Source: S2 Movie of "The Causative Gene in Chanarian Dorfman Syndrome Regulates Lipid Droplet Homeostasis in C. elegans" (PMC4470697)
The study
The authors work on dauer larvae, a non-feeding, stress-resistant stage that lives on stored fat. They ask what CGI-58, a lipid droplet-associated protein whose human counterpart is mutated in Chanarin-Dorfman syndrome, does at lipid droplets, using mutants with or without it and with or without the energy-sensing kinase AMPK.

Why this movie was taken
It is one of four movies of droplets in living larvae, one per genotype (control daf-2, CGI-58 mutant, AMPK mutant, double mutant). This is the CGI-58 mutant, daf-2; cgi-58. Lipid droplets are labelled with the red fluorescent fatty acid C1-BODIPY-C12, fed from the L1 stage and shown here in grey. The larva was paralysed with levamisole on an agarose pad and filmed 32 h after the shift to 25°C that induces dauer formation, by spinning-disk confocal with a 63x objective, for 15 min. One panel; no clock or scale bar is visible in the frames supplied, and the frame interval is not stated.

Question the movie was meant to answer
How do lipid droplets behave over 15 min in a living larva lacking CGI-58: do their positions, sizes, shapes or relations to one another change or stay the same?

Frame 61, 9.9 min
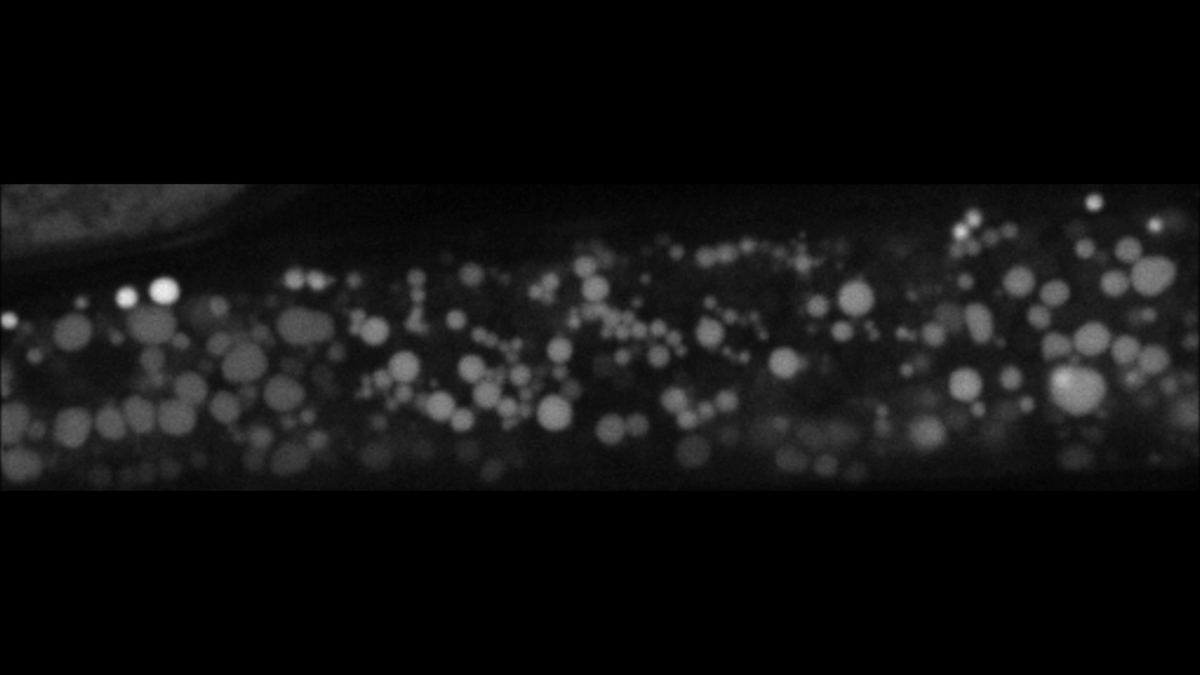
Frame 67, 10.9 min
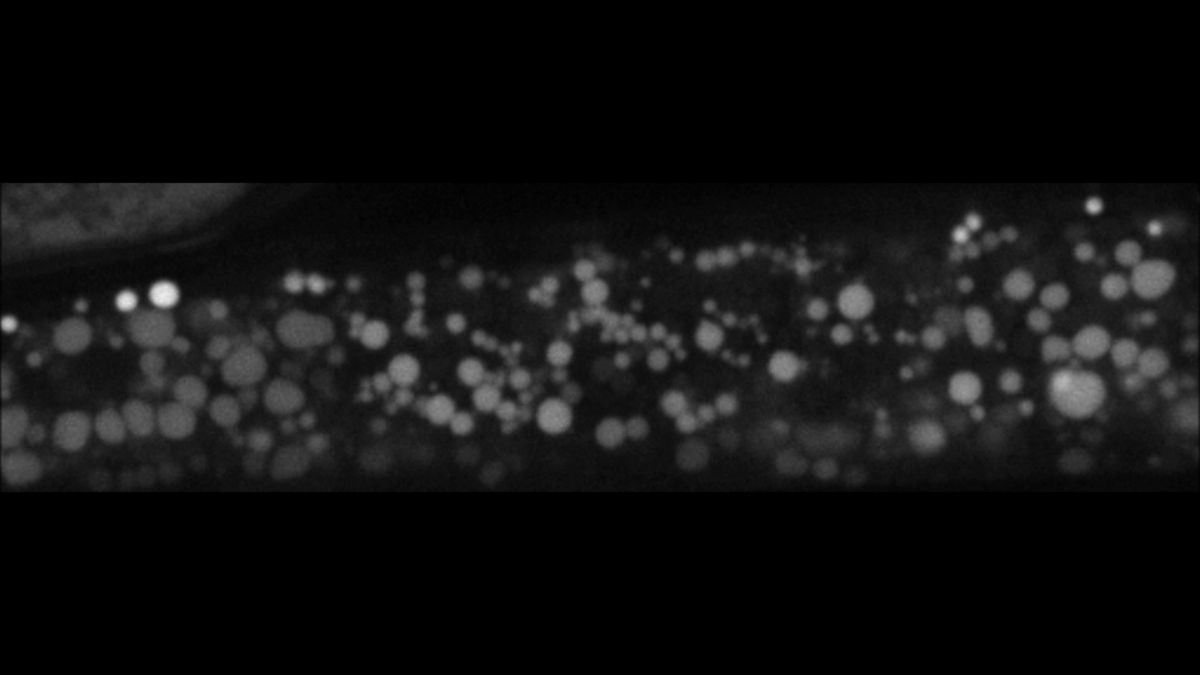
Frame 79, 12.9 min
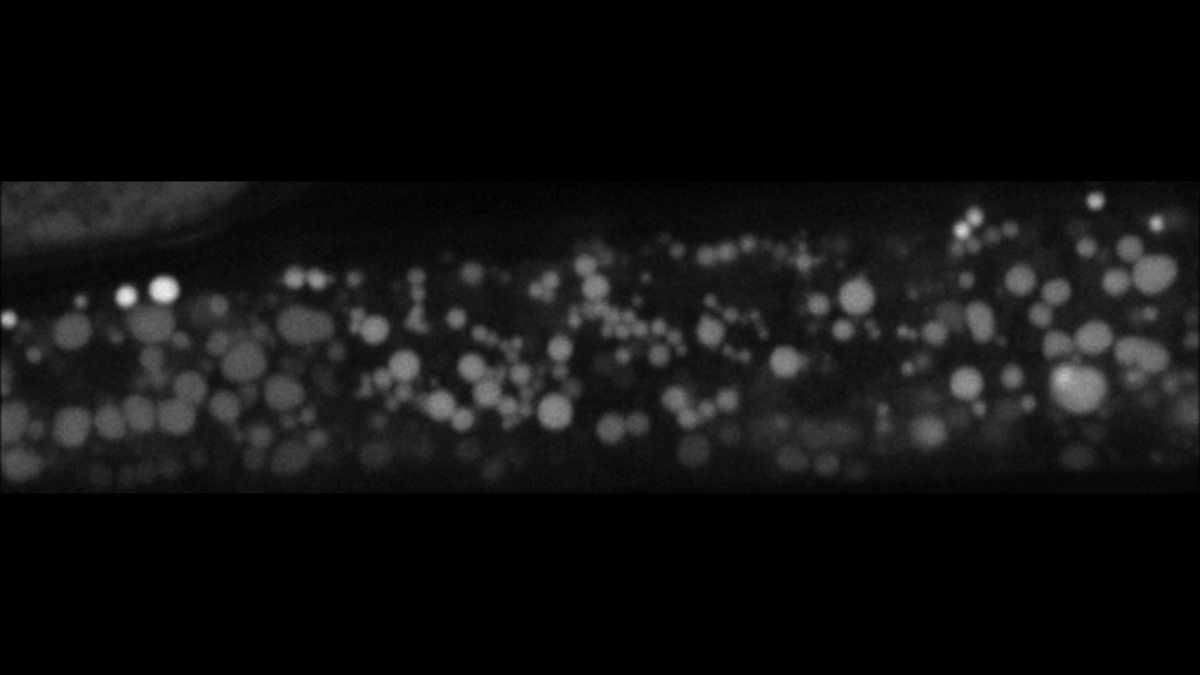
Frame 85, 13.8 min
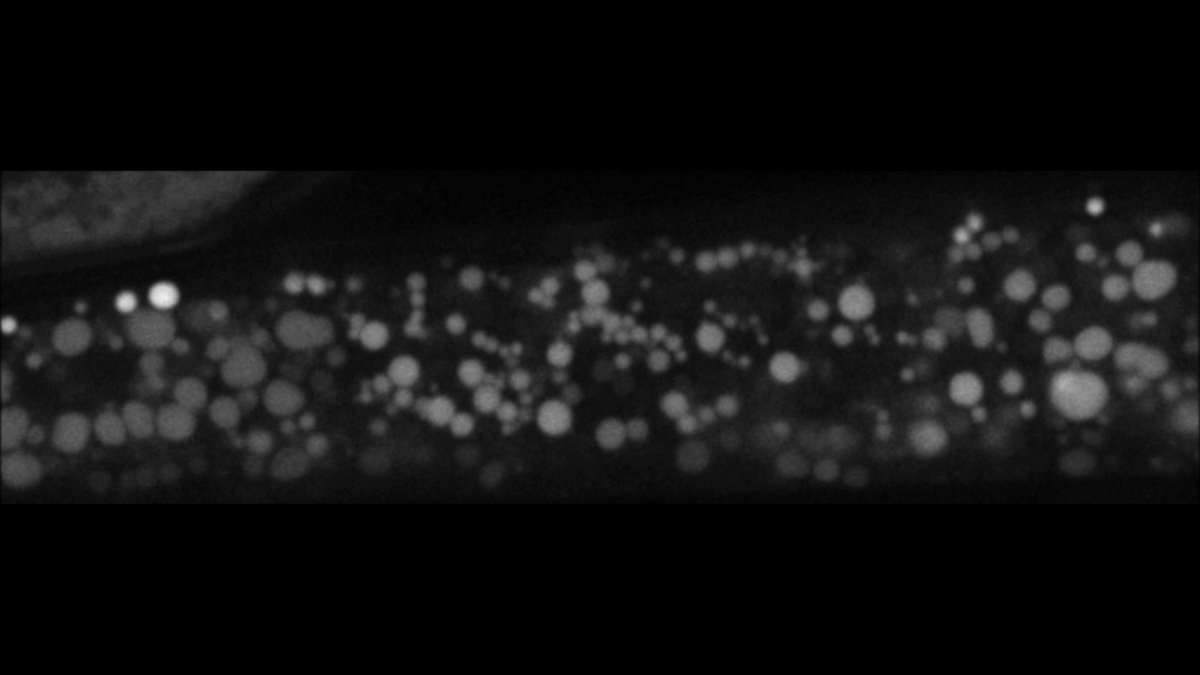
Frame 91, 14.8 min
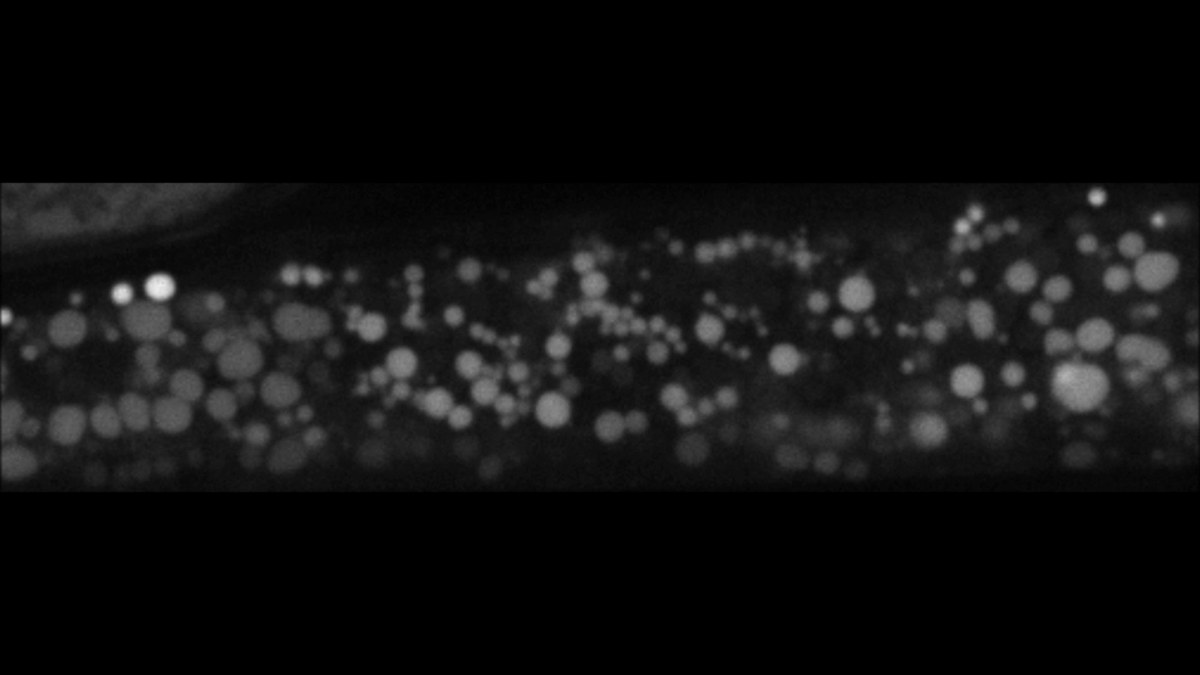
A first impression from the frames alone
A long-stable equal-sized pair merges abruptly after about 11 minutes. Seen: the pair keeps a clear boundary and steady sizes until 10.9 min, then is one elongated body from 11.9 min to the end. Inference: these droplets sat close together for at least 10 min before joining, so the limiting step seems to be a rare opening of the two monolayers, not the time taken to meet. That suggests a random, barrier-crossing event rather than steady lipid flow.

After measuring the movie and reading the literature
Touching fat droplets merge suddenly without CGI-58
In one living worm larva lacking the fat-droplet protein CGI-58, two nearly equal droplets sit side by side unchanged for about 11 minutes and then, between one image and the next, become one bean-shaped droplet that is still not round when the movie ends three minutes later.

What cannot be tested comes first. A random, barrier-crossing opening needs many waiting times, and this material gives five clear mergers in two larvae, with contact starts unseen.

The observation itself holds. The movie is 16 images, each shown six times, so resolution is about a minute. For twelve images the pair keeps its radii, its 28 px separation and its dark seam; in the next the centres are 5.5 px closer and the seam is nearly gone. Brightness and area are conserved. If one droplet had slid over the other, both outlines should have shrunk to about 11-12 px in the focal plane; they stay at 14-15. One side of the waist fills beyond what overlapping discs give, but this holds in only two of four pairs, and one of those had an excess beforehand, so it is supporting evidence only. A z-stack is missing.

A second merger occurs in the same larva and three in the larva lacking both CGI-58 and AMPK, plus one possible small one. None was seen in the control or the AMPK mutant after a rescan. That scan recovers nearly all full-size copies of the event, but smaller ones often score near background extremes, and the last two minutes of the control were checked only in patches. So: mergers in 2 of 2 larvae without CGI-58 and 0 of 2 with it, for large droplets.

Was meeting or opening the slow step? Three of five pairs show a flat wait of at least nine images and then a jump. One gives only two images of history and one had a visible gap. One long-waiting pair had no clear seam beforehand and may have overlapped in projection. An unequal pair kept its sizes before joining, which speaks against slow flow. A step set at the contact is likely for the target; an unseen gap or a push remains possible.

Three of five merged bodies stay elongated to the end, one rounds over several minutes, one cannot be judged. Surface excess, crowding or incomplete joining could explain this; none was tested.

The paper's Fig 5A marks both mergers of this larva with arrowheads and calls them fusion, while its text speaks of encounters. S5 and S6 show stills only. Abrupt joining with rounding as slow as 17.5 min is known in drug-treated adipocytes, and monolayer fusion is a measured barrier in synthetic droplets. What remains new is modest: a pair-by-pair record suggesting that merging per contact, and not only meeting, should be counted.

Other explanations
1. One partner slid over or under the other, or left focus: about 8%. For: no z-stack; PMC3009727 found 69.9% of apparent fusions in 3T3 cells to be separate in z; in 2 of 4 pairs the neck is no fuller than overlapping discs. Against: fitted radii stay above those sliding requires in 4 of 4 pairs; brightness and area conserved; neighbours unchanged at that step.
2. Gradual lipid flow with donor shrinkage (CIDE type): about 3%. Against: radii constant over 11 min. Equal partners make this a weak test; the unequal S4 8-9 pair is also constant for 9 images, then joins.
3. An unseen gap closed, or tissue movement pushed the pair: about 30%, compatible with coalescence. For: contact below optical resolution cannot be seen; one of five pairs had a visible gap; an S4 merger also falls at minutes 11-12. Against: separation flat until the jump.
4. Repeated, spliced or bleached frames: rejected as the cause. Repeats exist, but the change is local.
5. Laser or levamisole stress: not excluded; the same handling gave none seen in S1 and S3.

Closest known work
PMC4470697 (opened): same movie, both mergers marked in Fig 5A; no kinetics, described as encounters.
PMC3009727 (opened), the nearest for kinetics: drug-triggered adipocyte droplets join surfaces within one frame; about a quarter then round slowly, mostly within 100 s, a few up to 17.5 min. Same: abrupt joining of neighbours, delayed rounding, volume kept. Differs: drugs in cultured cells, faster sampling, surface marker. Its strict criteria (z-check, irregularity under 2 min) would not accept the target event.
PMC12692553 (opened): monolayer fusion is the rate-limiting barrier for protein-free droplets; the first reader's mechanism, in vitro.
PMC4755750 (opened): CIDEA pairs dock, then transfer lipid slowly with donor shrinkage; docking alone is not enough.
PMC5457427, PMC3237475: search results only.
Left as new: the waiting and rounding record of individual pairs in living cgi-58 dauer larvae.

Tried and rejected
Blob-based contact counting missed the known pair; discarded. Two-sided neck width was spoiled by a small droplet below; replaced in checks. The first scan was not specific: S1's top scores (0.28-0.44, minutes 13-15) exceed the true events, and S3's reach 0.36 near moving borders. I therefore rescanned S1 (minutes 0-13) and S3 away from borders: top scores 0.25 and 0.27, and none of the ten top patches per movie is a merger by eye. S1 minutes 13-15 were only checked by eye in six patches. Sensitivity: full-size injected events exceed 0.28 in 97-100% of placements, but at 0.6 size only 0-10% do, although all exceed the native 95th percentile. Smaller mergers in S1 and S3 could be missed, as the possible small S4 merger (0.25) shows. Fisher 5 of 169 against 0 of 198 touching pairs, p = 0.02, is not relied on: pairs are over-segmented and there is one larva per genotype. No hazard fit with five events.

